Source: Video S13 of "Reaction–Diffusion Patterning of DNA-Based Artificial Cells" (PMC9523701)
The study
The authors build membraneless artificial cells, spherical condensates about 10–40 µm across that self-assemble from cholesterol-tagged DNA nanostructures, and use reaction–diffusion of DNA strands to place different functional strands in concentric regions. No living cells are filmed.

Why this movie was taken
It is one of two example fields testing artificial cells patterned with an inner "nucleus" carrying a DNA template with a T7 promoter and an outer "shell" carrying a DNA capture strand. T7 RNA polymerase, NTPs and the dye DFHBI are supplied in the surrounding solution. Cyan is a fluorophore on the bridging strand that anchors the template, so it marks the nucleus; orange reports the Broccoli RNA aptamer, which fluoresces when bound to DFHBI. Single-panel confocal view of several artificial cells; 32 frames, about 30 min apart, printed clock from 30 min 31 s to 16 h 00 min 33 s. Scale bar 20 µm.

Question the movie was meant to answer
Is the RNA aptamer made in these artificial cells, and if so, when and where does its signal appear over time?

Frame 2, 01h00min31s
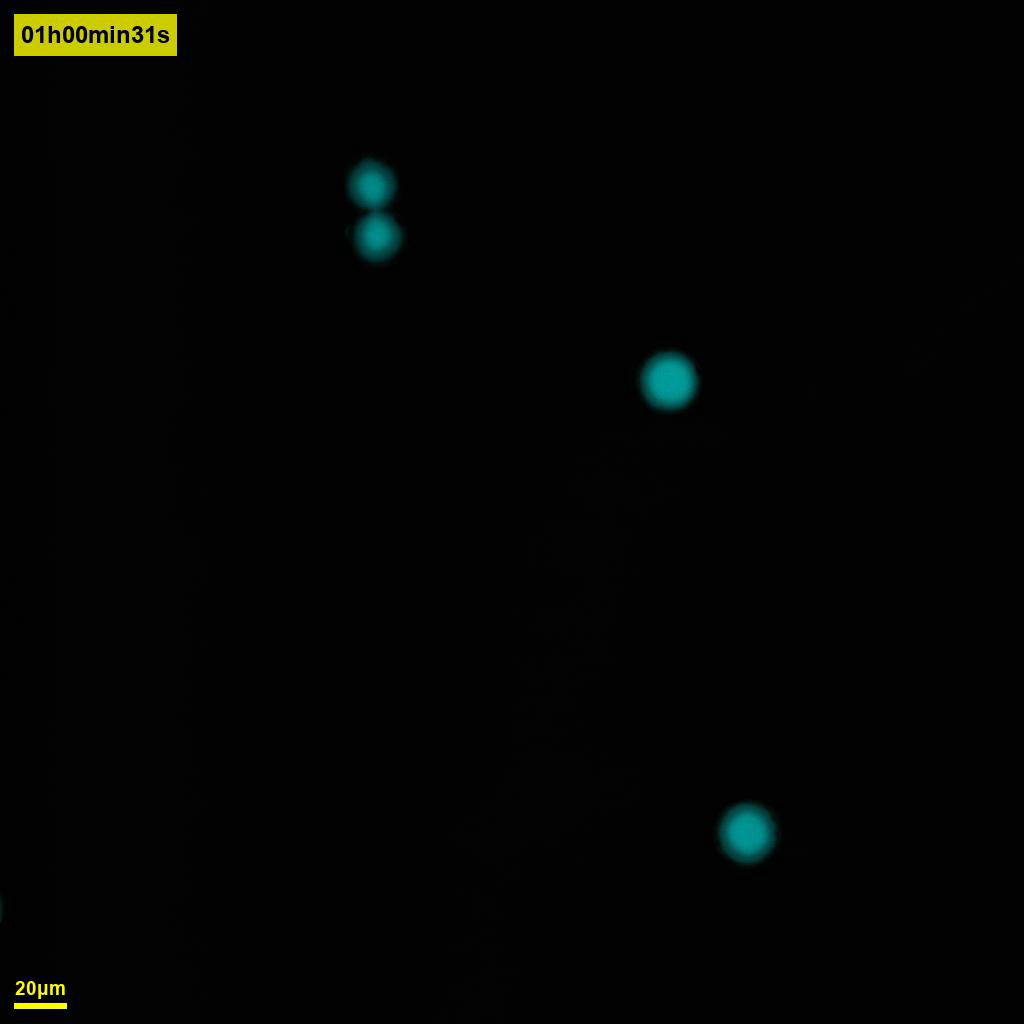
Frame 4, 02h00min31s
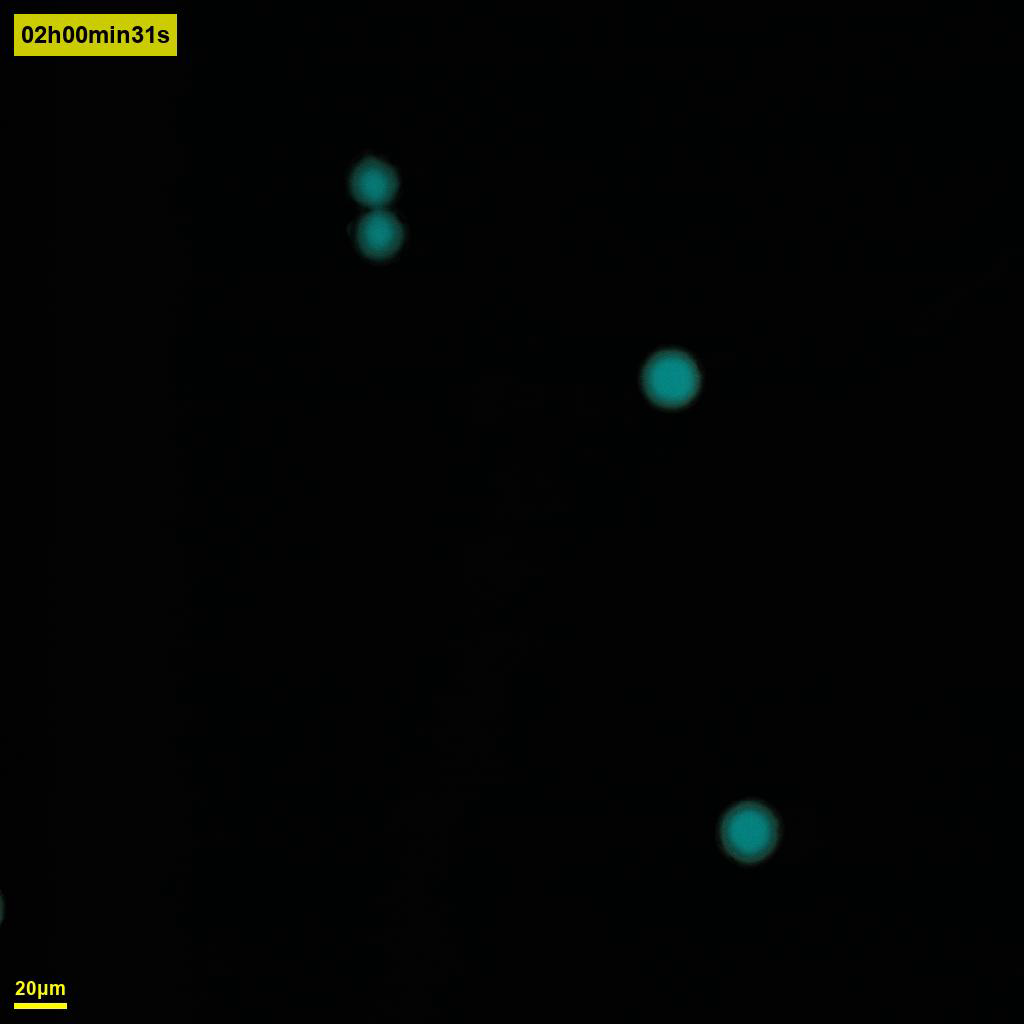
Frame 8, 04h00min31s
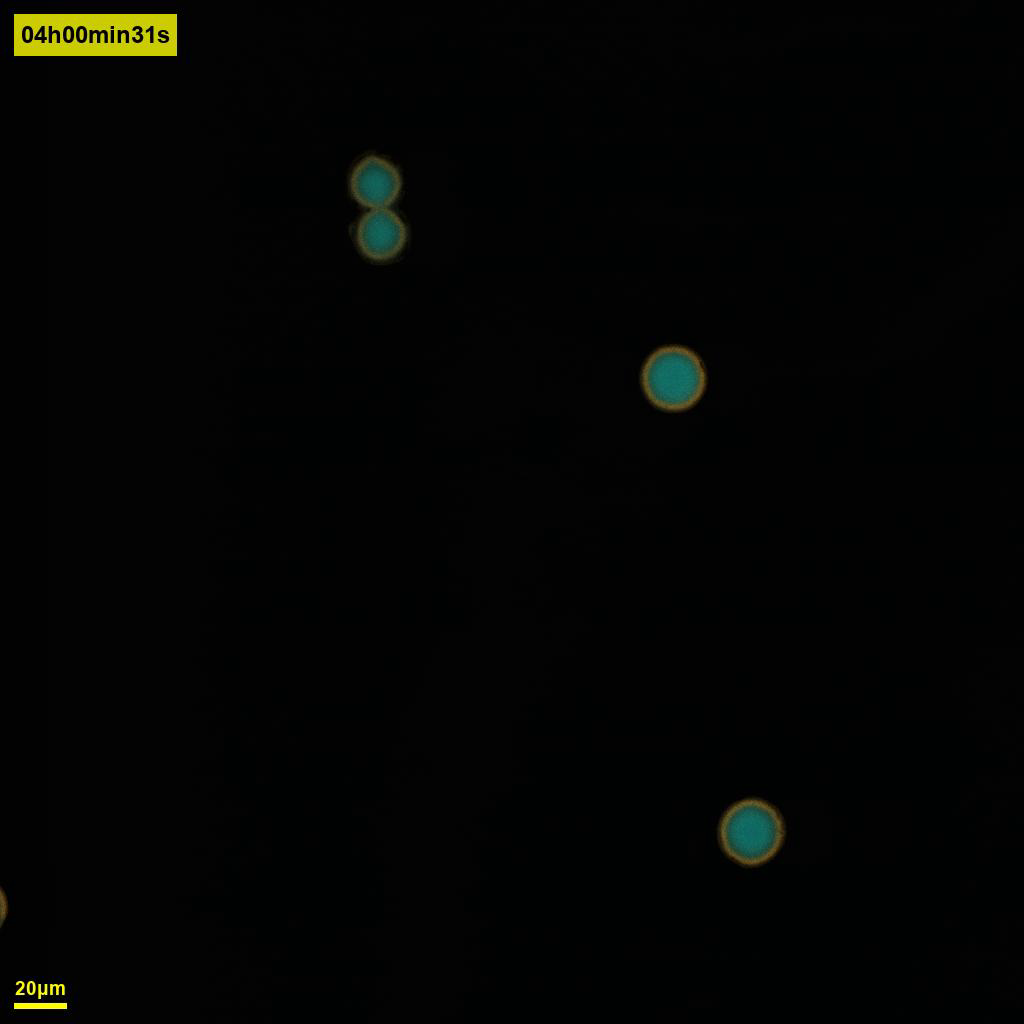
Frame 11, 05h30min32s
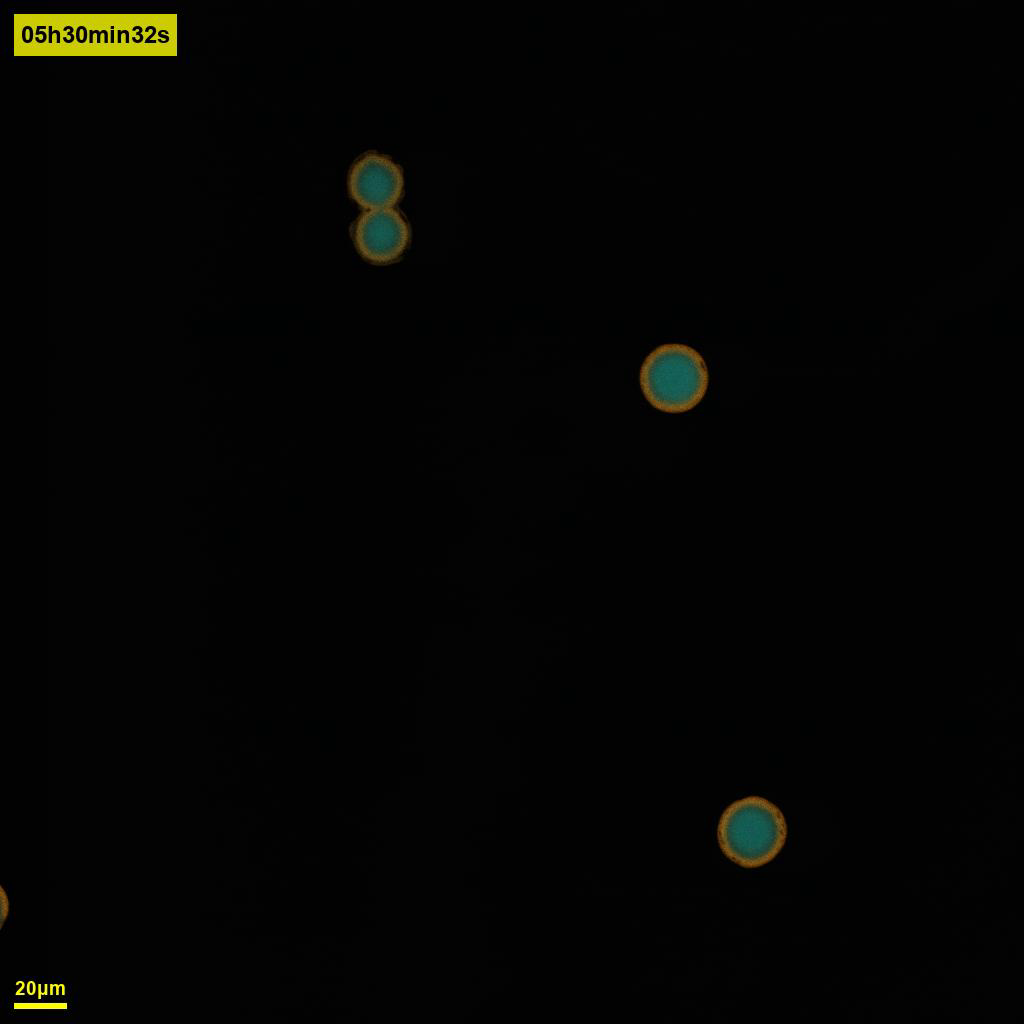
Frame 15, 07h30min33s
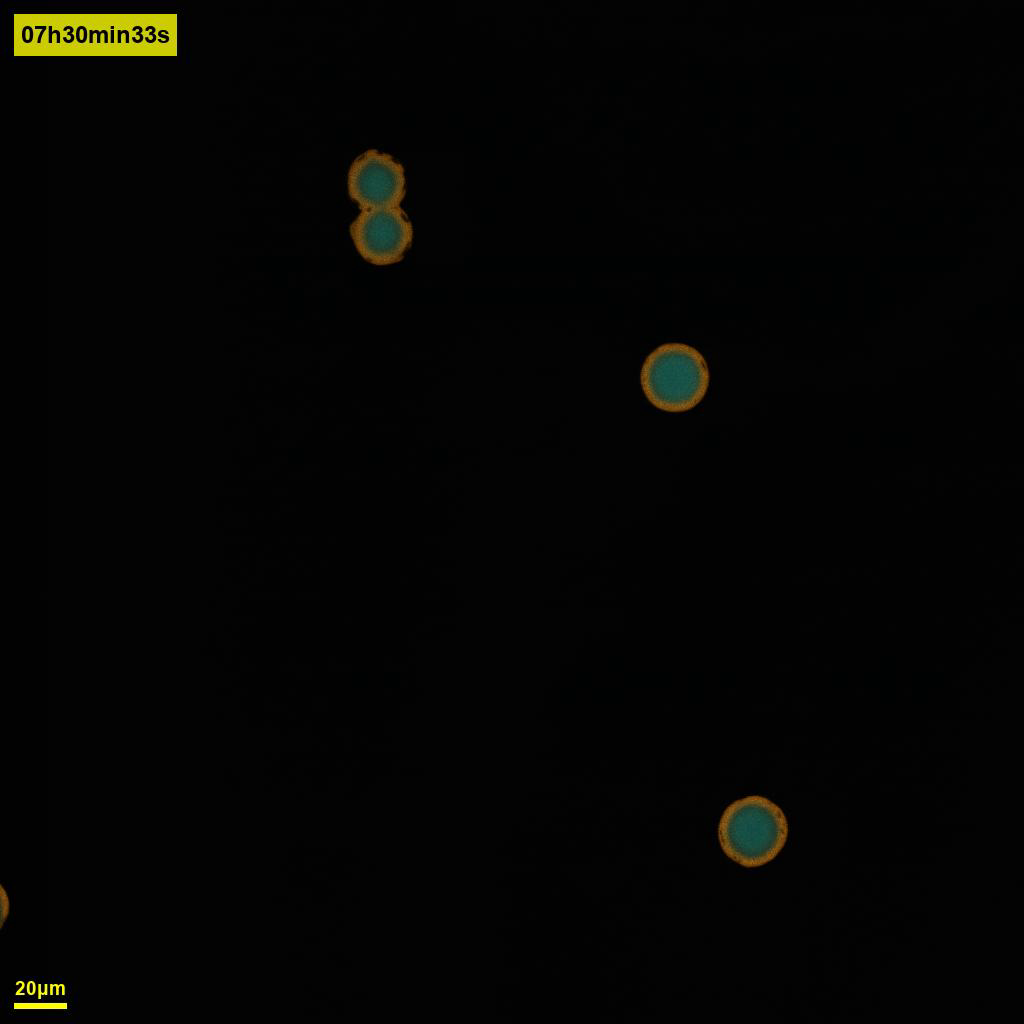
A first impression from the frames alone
Captured Broccoli RNA crosses the shell from the nuclear border outward as a front. Seen: the aptamer first rings the nucleus at 1.5-2 h. The inner ring then brightens only a little while the outermost zone roughly doubles between 4 and 5.5 h. The pair completes the same passage by about 7 h. Inference: capture strands near the source bind RNA until nearly full, and later transcripts must pass them, as in a diffusion-with-saturable-binding front. If so, front speed would report RNA output against capture density. A competing idea is that polymerase works mostly in the border zone where the nuclear marker's skirt overlaps the shell, because it meets those templates first.

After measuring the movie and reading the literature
Captured RNA fills the shell inside out
In these DNA droplets the glowing RNA made in the core fills the surrounding shell from its inner edge outward over about 5 to 8 hours, as the authors themselves report and plot; the timing fits binding sites that fill up one layer after another.

The first reader saw captured RNA cross the shell from the nuclear border outward. The pixels bear this out. In both isolated cells a faint ring appears at the nuclear border at 1.5-2 h. By 4 h the inner shell is at 0.87-0.88 of its final brightness and the outer at 0.43-0.46; from 4 to 5.5 h the inner zone gains about 10% and the outer more than doubles. Half-filling moves outward at 1.2-1.6 µm/h, and the touching pair finishes at about 7 h. The display is not saturated and the nucleus keeps its width.

The order holds in 6 of 6 cells over two fields, and in 32 of 32 sectors of the four isolated cells. The zoomed movie S15 almost certainly repeats one of those cells and is not counted. The same measure reports the opposite direction when a strand comes from outside.

The cause is not tested by any movie here: capture density was not varied, no imaged cell lacked capture strands, and polymerase was not seen. The best explanation is a source in the nucleus feeding a finite set of capture strands. In 4 of 4 isolated cells a finite-site model reproduces the lag between inner and outer shell, while linear reversible binding gives a lag far too small and non-saturating binding gives none. One result goes the other way: in two of the four cells a free-form equal-filling description has the higher total R2, although it has no lag at all. Bulk fluorimetry, on other samples, still rises at about 400 min, so a shell that stops at 5.5 h is more likely full than starved (inference).

Whether polymerase works mostly at the nuclear border cannot be told, because the dim nucleus lies under blur from the bright shell. Fill time followed shell volume over nuclear radius in six cells, but that was one of six ratios tried, and uptake per nuclear volume, similar in five of six, speaks against it.

The central observation is not new. The paper states that signal builds up from the inside out and marks the outward front with an arrow in Fig 4d. Fig S16 plots six more maps, and Fig S17 shows bulk-made RNA filling from outside in. What I did not find there is a speed for the RNA front or a finite-site fit to it, a modest extension of the paper's own model for patterning strands. Binding fronts are also known in other DNA condensates (PMC12373509). I score it low: real, well measured, already reported.

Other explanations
1. Equal fractional filling plus blur. Against: predicts the same half-fill time at all radii, but outer lags inner in 32 of 32 sectors of four isolated cells; fixed blur would shrink the lag, not create it. For: higher total R2 in 2 of 4 cells. About 3%.
2. Linear reversible binding (retarded diffusion, no saturation). Against: too small a lag in 4 of 4 cells. For: R2 only 0.015-0.04 lower; affinity unmeasured; richer versions not tried. About 10%.
3. Polymerase works mainly near the nuclear border. About the source, compatible with the front. For: post hoc, time to 90% fill tracked shell volume / nuclear radius (Spearman 0.94, n = 6) and not shell/nuclear volume (0.09). Against: six ratios tried on two fields, and shell thickness also tracks it (0.83); uptake per nuclear volume is similar in 5 of 6 cells, the reverse of what it predicts. Nuclear red is blurred by the bright shell and cannot locate synthesis. Cannot tell; about 30% that it contributes.
4. Uneven capture profile. Each radius is divided by its own plateau, and the order remains in 6 of 6 cells. Alone about 2%.
5. RNA made in bulk and entering from outside. Against: that fills outside-in (Fig S17), and supernatants give no signal (Fig S19). About 1%.
6. Focus drift or droplet growth. Against: stable nuclear width; stable brightfield outline in S16 by eye, 1 cell. About 1%.

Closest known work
Nearest: PMC9523701 (source; opened): same front in the same movies. Left over: only a front speed and a finite-site fit for the RNA, a modest quantification.
PMC12373509, Ballistic diffusion fronts in biomolecular condensates (opened): DNA strands binding a DNA condensate give a sharp front moving linearly in time. Differs: strand enters from outside, and sharpness comes from binding-driven swelling and an arrested-to-dynamic change; no internal RNA source.
PMC12423304, DNA protonucleus (opened): transcription in a DNA condensate proceeds from edge to centre as polymerase and NTPs enter, with a weaker gradient after pre-loading polymerase. Relevant to the border-synthesis rival; no capture shell.
PMC9320857 (opened): RNA made in proteinosomes diffuses to probes in other protocells; in the passages read, no radial front inside one compartment.
Binding-site barrier in tumours, PMC8895951 and PMC3499177 (search only, a check, not opened): a lead to a known analogue.

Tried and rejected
First crops missed the cells because of wrong coordinates; redone in checks. Fill time against shell/nucleus volume: no relation over six cells. Uptake rate per nuclear volume: 189-246 in five cells but 82 in S14 cell a; per area or radius no more constant, so no scaling law is claimed. S15 rejected as an independent repeat. Nuclear red as a readout of where synthesis happens rejected because of shell blur. First model fits (two cells, one start, parameters at bounds) replaced by four cells and two starts. The touching pair has irregular knobs at its rim, so its speed is rougher and it was left out of the fits.

